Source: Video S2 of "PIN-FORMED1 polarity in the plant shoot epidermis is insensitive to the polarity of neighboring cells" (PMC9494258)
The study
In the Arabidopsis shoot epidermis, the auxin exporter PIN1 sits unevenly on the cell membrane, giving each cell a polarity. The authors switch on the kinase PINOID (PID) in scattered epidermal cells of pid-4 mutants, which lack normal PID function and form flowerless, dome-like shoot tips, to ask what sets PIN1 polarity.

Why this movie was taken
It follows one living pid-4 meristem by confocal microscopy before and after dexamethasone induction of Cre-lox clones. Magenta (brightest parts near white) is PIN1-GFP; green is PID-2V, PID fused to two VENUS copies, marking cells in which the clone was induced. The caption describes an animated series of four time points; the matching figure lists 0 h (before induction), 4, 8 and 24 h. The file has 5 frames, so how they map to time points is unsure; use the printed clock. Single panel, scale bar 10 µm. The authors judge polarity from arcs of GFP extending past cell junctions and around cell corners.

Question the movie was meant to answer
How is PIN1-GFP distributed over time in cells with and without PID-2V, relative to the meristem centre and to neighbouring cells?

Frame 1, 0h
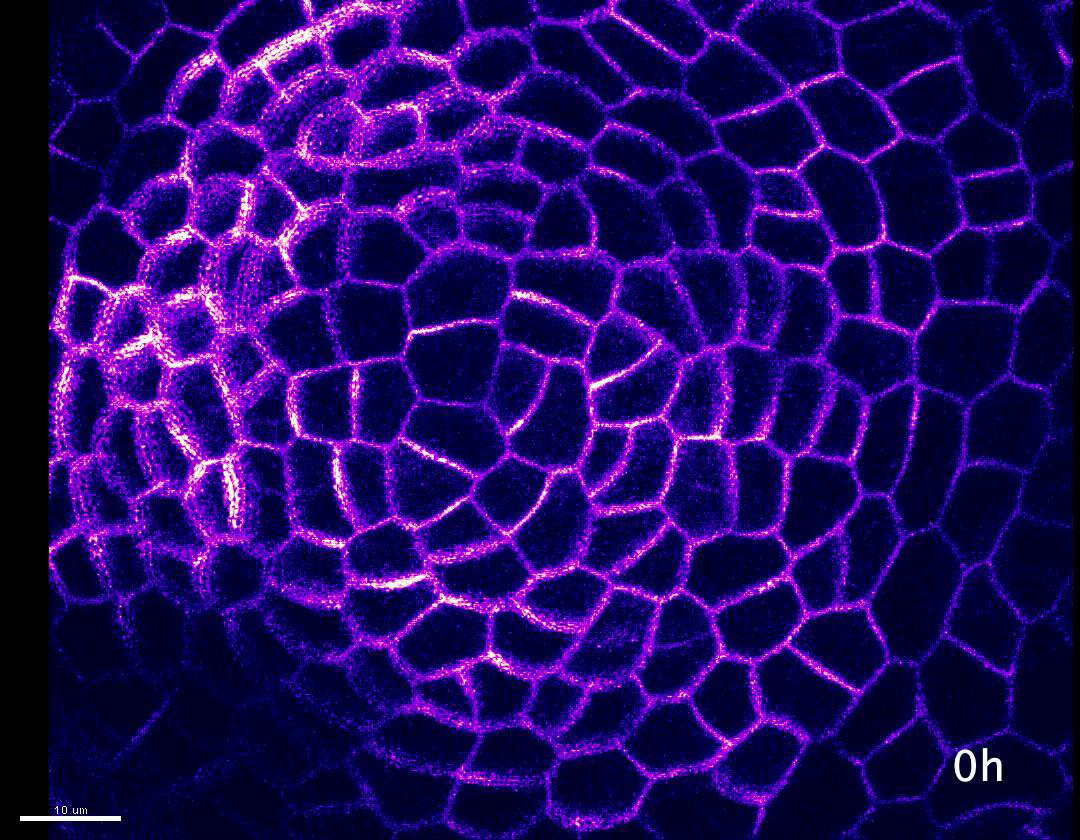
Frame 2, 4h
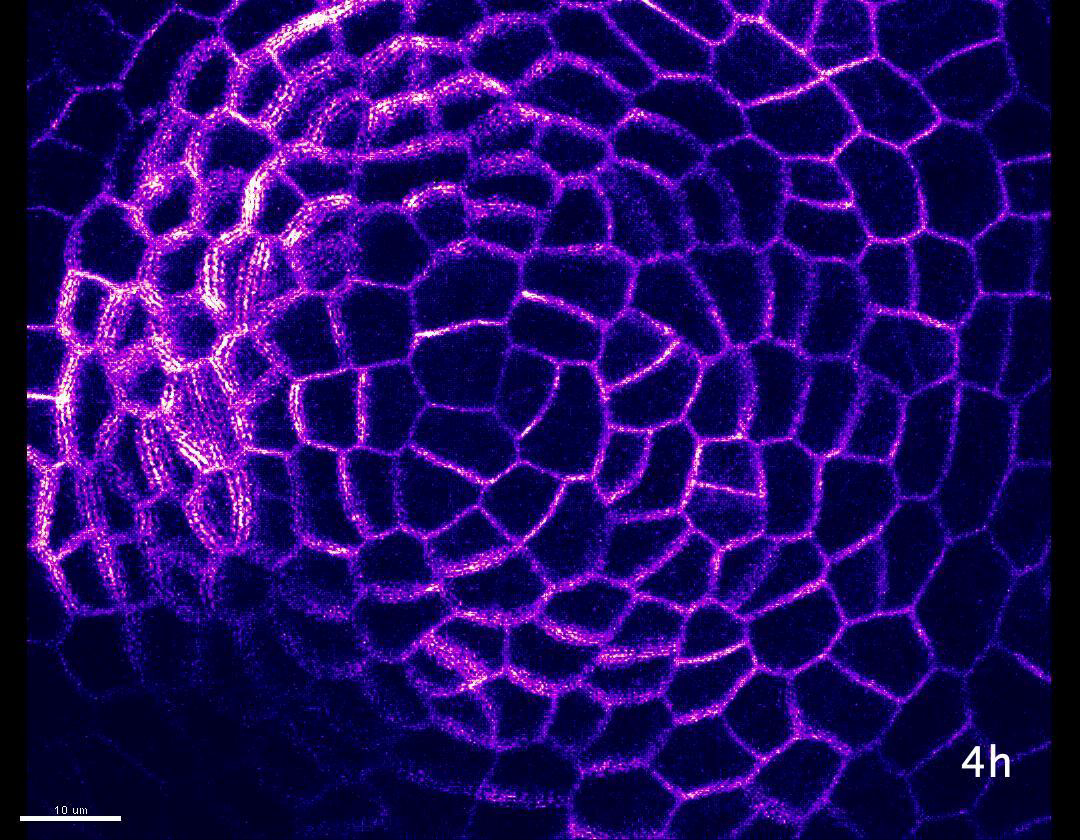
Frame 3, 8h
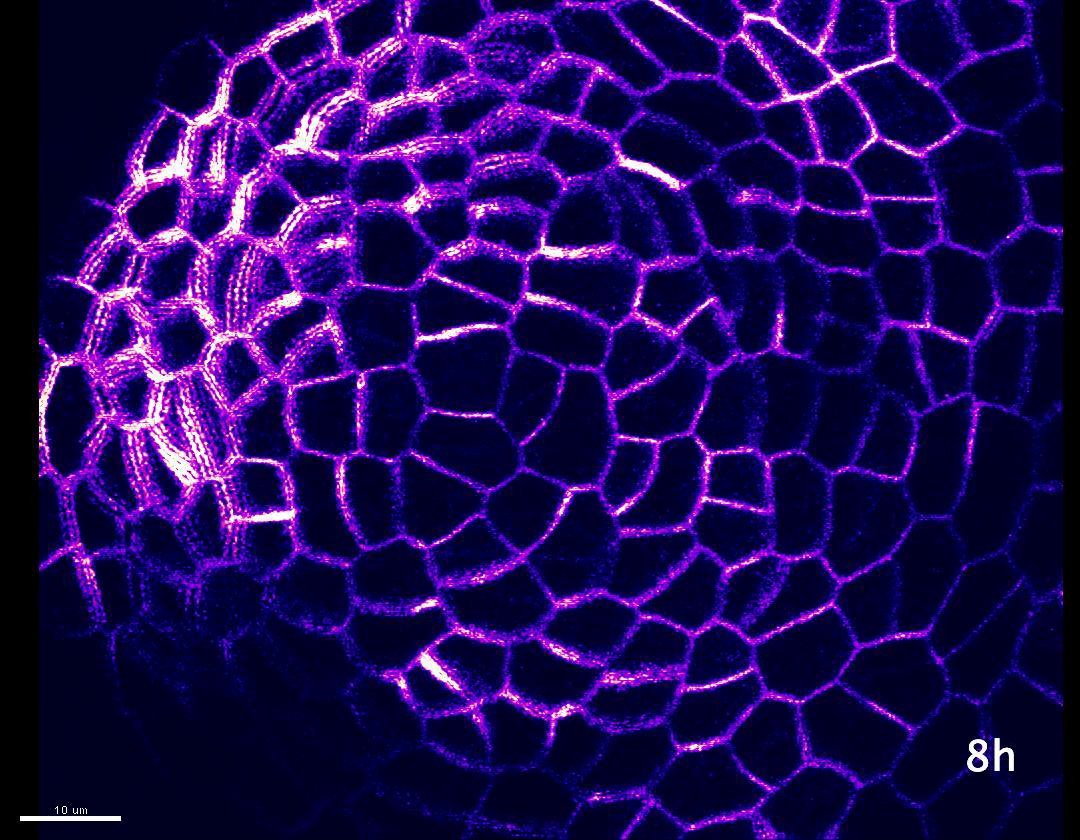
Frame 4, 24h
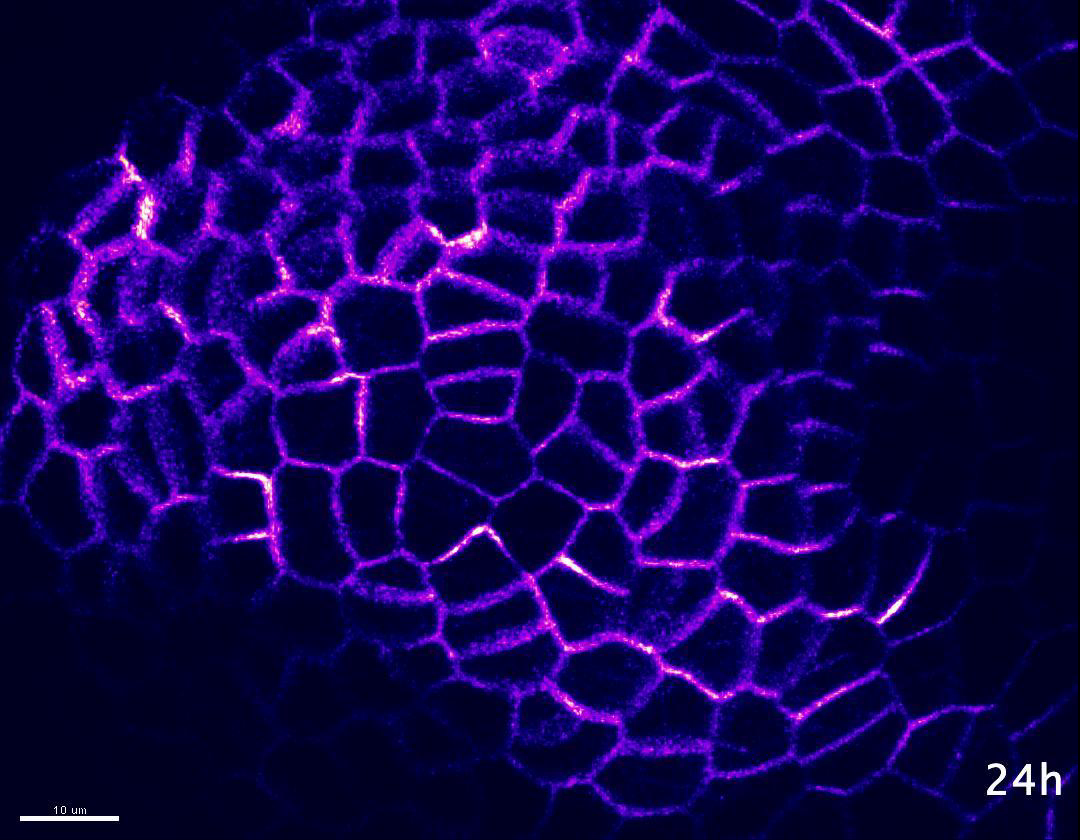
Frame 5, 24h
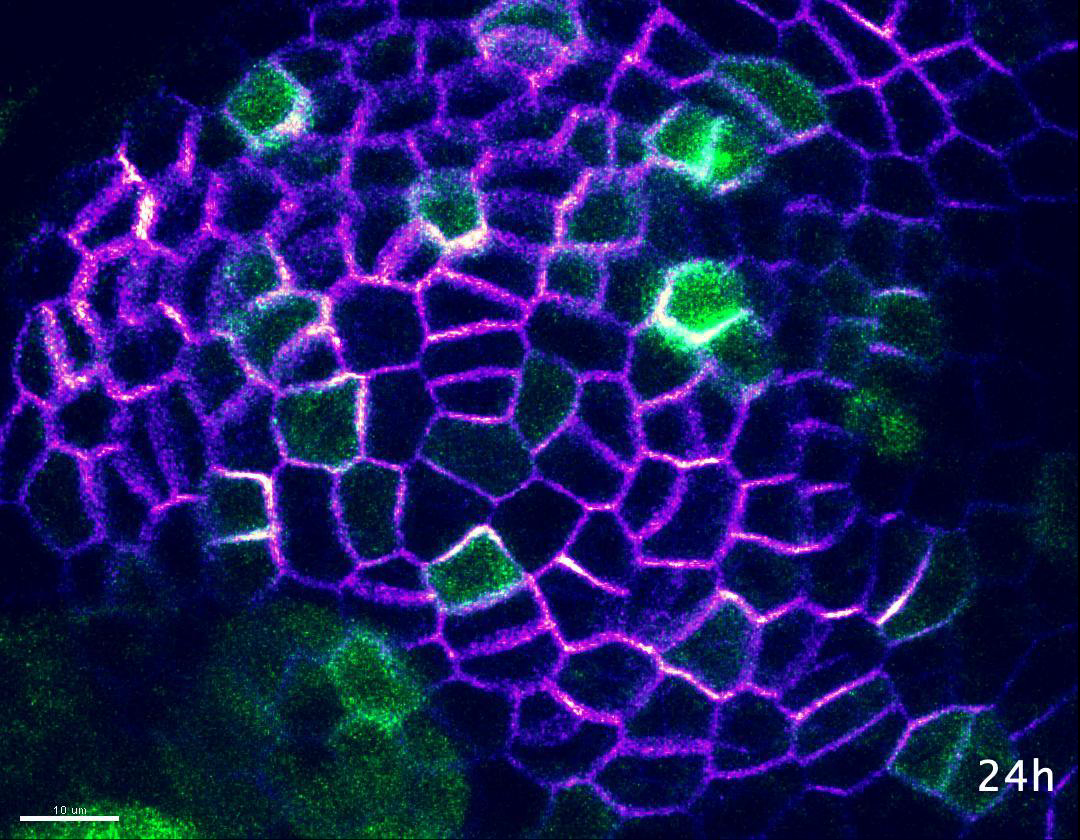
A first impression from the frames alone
Clone edges put opposite polarities side by side without visible correction. Seen: the clone just below the centre has an inward arc while the unlabelled cell directly outside keeps a broad outer band, so the two appear to point away from each other. Inference: auxin should be drained from this outer edge and, where inward clones meet outward unlabelled cells on their inner side, exporters would face each other across a shared wall. Models in which cells align PIN1 to their neighbours' auxin would predict some adjustment of the neighbours. Its apparent absence by 24 h suggests the radial cue dominates, that neighbour feedback is weak in pid-4, or that it is slower than this movie.

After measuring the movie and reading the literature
Plant cells keep polarity beside opposite neighbours
At 24 hours, in the one place examined closely, a mutant shoot-tip cell given the kinase PINOID has the auxin exporter PIN1 on its inward side while the unlabelled cell just outside still has an outward band, which is what the source paper already reports as its main conclusion.

What this movie cannot show comes first. Whether neighbours adjust needs many touching cells compared, before and after, with distant ones. I could only compare them at 24 h, and that test was inconclusive: 13 touching against 4 distant cells, P = 0.16. Its rim measure mixes both sides of each wall.

In pid-4 shoot tips PIN1 mostly sits on the outward side of epidermal cells (Fig. 1B). The reader noticed an inward clone next to an outward-banded unlabelled cell. That pair is there. The clone's arc wraps its inward corner and is present without the green channel. Its inner-left to outer wall ratio is about 1.05, 0.73, 1.00 and 1.70 at 0, 4, 8 and 24 h. Across the tissue 13 of 21 clone cells read inward and 5 outward, and clones were mostly inward at every threshold tried.

The neighbour side is weaker. The focal neighbour keeps a band 1.22 µm wide, but by rim intensity it is symmetric, the band has dimmed, and its right side wall rose from 264 at 8 h to 500 at 24 h. Of 13 touching cells only 3 read outward, 3 inward and 7 neither. Of those directly outside a clone, 2 of 4 read outward and none inward, falling to 0 of 2 outward at stricter thresholds. Tilted walls on the dome could produce part of the bands. So 'opposed polarities' is seen for one pair and 'without correction' is not established by my measurements.

The paper supplies what the movie lacks. Its title is the finding. The Results say mutant neighbours remained basal, and the Discussion sets this against flux and indirect-coupling models. The graphical abstract draws a single upward cell among downward ones. Figure 2I marks this clone; 2K-M shows plasmolysed cells; 2N finds no significant shift outside clones. Figure S1M-Q follows another view of the switch, with bipolar PIN1 at 8 h, and S1S-U shows exporters facing each other at 72 h.

The best explanation is PID acting within its own cell, with neighbours that do not copy it, about 75% likely and mainly on the paper's evidence. Cause, auxin drainage and weak feedback were not tested. The authors concede that neighbours without PID may be unable to perceive the clone. TMO5 acts non-cell-autonomously on PIN1, a different signal. Nothing in the main claim is new; the side wall is a one-cell hint.

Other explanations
(1) The neighbour cannot respond because it lacks PID: conceded by the authors. It would explain a static neighbour, not why PID cells ignore basal neighbours. Not excluded; about 45% as the reason the neighbour is static. (2) Broad outer bands are partly tilted walls on the dome: about 1.2 µm wide against about 0.65 µm for inner walls at most time points, and the neighbour's rim intensity is symmetric. About 50% as a contribution; does not explain the clone's switch. (3) Shared-wall signal assigned to the wrong cell: cannot be resolved in this movie; the plasmolysed images argue that opposition is real elsewhere. (4) VENUS bleed-through makes the arc: the arc is present in PIN1-only frame 4; about 5%, as spectral separation was not tested. (5) A slow or partial neighbour response: the side wall brightening is the only hint, 1 cell; about 10%.

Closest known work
PMC9494258 (opened; the source): same frame and same conclusion, with more cells, plasmolysis and 72 h. Nothing of the main claim is left as new. PMC12752488 (opened, passages and abstract): same group; TMO5 promotes PIN1 convergence non-cell-autonomously downstream of MONOPTEROS; a different signal, not a test of neighbour PIN1. PMC8195499 (opened, passages): questions the evidence for auxin feedback on PIN polarity; no mosaic PID. PMC2957402 and PMC4969039 (found in search, not opened): PIN1 and microtubule alignment; models of convergence in kan1 kan2 leaves.

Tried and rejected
Rim polarity after watershed and its repeat over 4 green thresholds and 2 shape filters: supports inward clones, cannot establish neighbour polarity or a neighbour effect (2-9 distant cells, shared walls, flank errors, out-of-focus green). Straight-line profiles at 24 h: replaced by tracked walls. Video S1 as a control: not usable. Frames 4 and 5 as two times: same 24 h image. Tracking every clone-edge neighbour from 0 to 24 h with control walls was not done.

